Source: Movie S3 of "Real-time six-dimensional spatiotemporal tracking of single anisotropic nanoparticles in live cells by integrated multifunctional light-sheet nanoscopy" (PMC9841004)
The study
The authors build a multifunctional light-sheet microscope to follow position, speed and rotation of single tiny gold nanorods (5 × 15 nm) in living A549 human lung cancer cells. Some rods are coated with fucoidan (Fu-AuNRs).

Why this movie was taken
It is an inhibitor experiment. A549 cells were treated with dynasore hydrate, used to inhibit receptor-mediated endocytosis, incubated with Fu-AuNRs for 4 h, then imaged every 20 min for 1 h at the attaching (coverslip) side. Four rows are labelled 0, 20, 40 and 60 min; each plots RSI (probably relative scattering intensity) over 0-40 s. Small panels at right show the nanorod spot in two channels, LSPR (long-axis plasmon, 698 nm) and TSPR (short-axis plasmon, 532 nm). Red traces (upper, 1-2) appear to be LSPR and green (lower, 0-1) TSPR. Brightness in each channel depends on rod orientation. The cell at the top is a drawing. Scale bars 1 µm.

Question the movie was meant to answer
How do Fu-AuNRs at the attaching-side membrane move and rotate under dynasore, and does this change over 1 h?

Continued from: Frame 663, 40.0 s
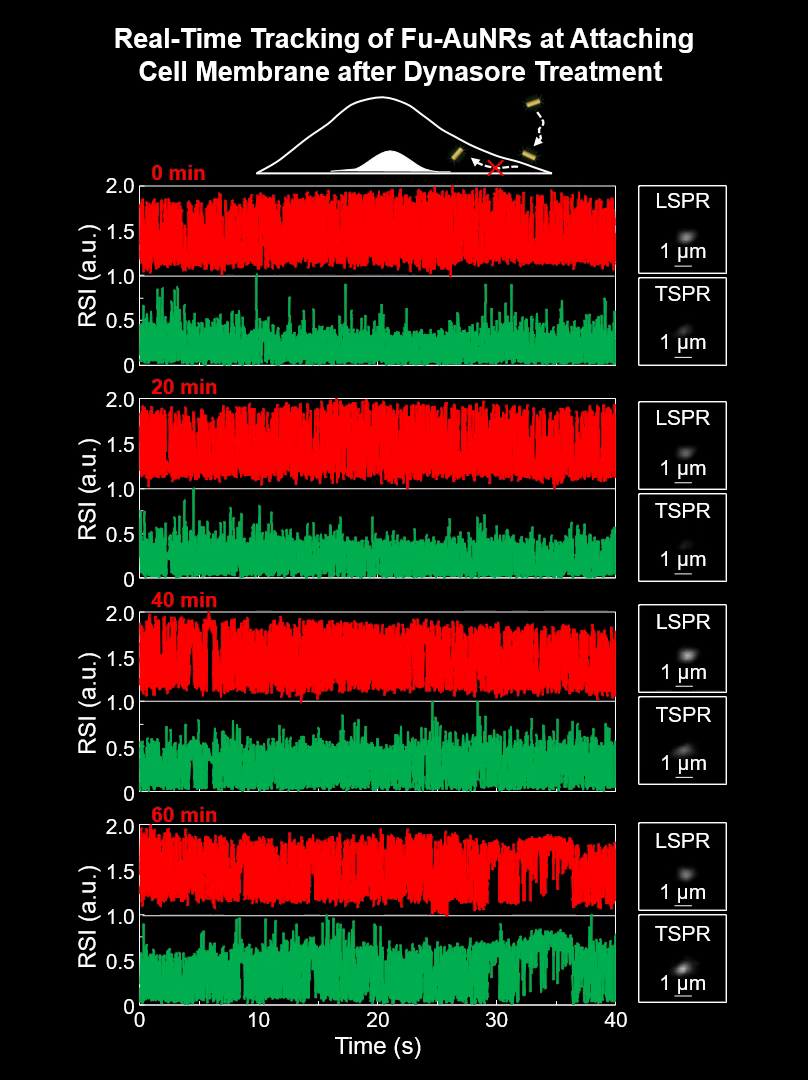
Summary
Fucoidan-coated nanorods bind the basal membrane of A549 cells, probably through receptors. Dynasore blocks dynamin, the GTPase that cuts endocytic pits free, so bound rods should mostly stay outside. Rotation can then report how tightly the membrane holds each rod.

All four rods showed wide, dense swings for most of the 40 s, and the two signals rose and fell together throughout (correlation 0.77-0.89). Turning on a flexible attachment could produce this, but so could bobbing through focus or changing illumination. The 0 and 20 min rods kept this up throughout, with only slight gaps. The 40 min rod was briefly caught near 4.4, 5.9 and 24 s, each time for about 0.3 s or less. The 60 min rod paused near 8.7 and 14.5 s, then for about 0.8 s from 29.3 s. From about 32 to 36.4 s its low values became sparse while its short-axis ceiling rose to about 0.85, levelled off and eased slightly. Wide swings then returned abruptly, so the hold was reversible. No spot clearly travelled.

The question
The movie answers this partly. Under dynasore, the bright spots stay in place to within about 0.1 µm over 40 s, and the rods probably keep rotating on flexible attachments, as the dense swings in the 10.2, 20.3, 30.5 and 40.0 s frames suggest but do not prove. The panels may follow the rod, so movement along the membrane is poorly tested. Over the hour the main behaviour did not change; the clearest difference is longer catching at 40 and especially 60 min, best seen at 30.5 and 40.0 s. One trace per time point cannot make this a trend. A companion recording of an untreated cell shows one rod travelling several micrometres over about 155 s at the same side, which fits blocked uptake here, but the movie has no depth view and does not itself show that uptake was blocked.

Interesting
1. The 60 min rod's catches lengthened before a sudden release. Fucoidan-receptor bonds may accumulate and give way, or the rod may slip from a stalled pit. The event is clear, its cause uncertain. It lasted about 4 s, whereas transferrin-coated rods in untreated A549 cells stay quiet for tens of seconds in clathrin-coated pits (PMC5638882). Imaging rods with labelled clathrin and dynamin, and varying fucoidan density, would separate these.

2. Both axes brightened and dimmed together in every recording, whereas in the companion dynasore movie of the upper membrane they were only weakly linked (0.2-0.46). Basal rods may turn mainly in the plane of the membrane, if the two beams are polarised at right angles, or may bob with it; shared illumination changes are also possible. I am confident of the coupling but not of its cause. Known beam polarisations, three-dimensional tracking beside a membrane dye, and rods fixed to glass as a control would test this.

3. The usual short-axis ceiling is higher at 40 min (about 0.6) and 60 min (about 0.7) than at 0 and 20 min (about 0.45). Rods may come to sample different tilts as attachment matures, but different rods or scaling could explain it; confidence is low. Following many single rods for the whole hour, with and without dynasore, would tell.

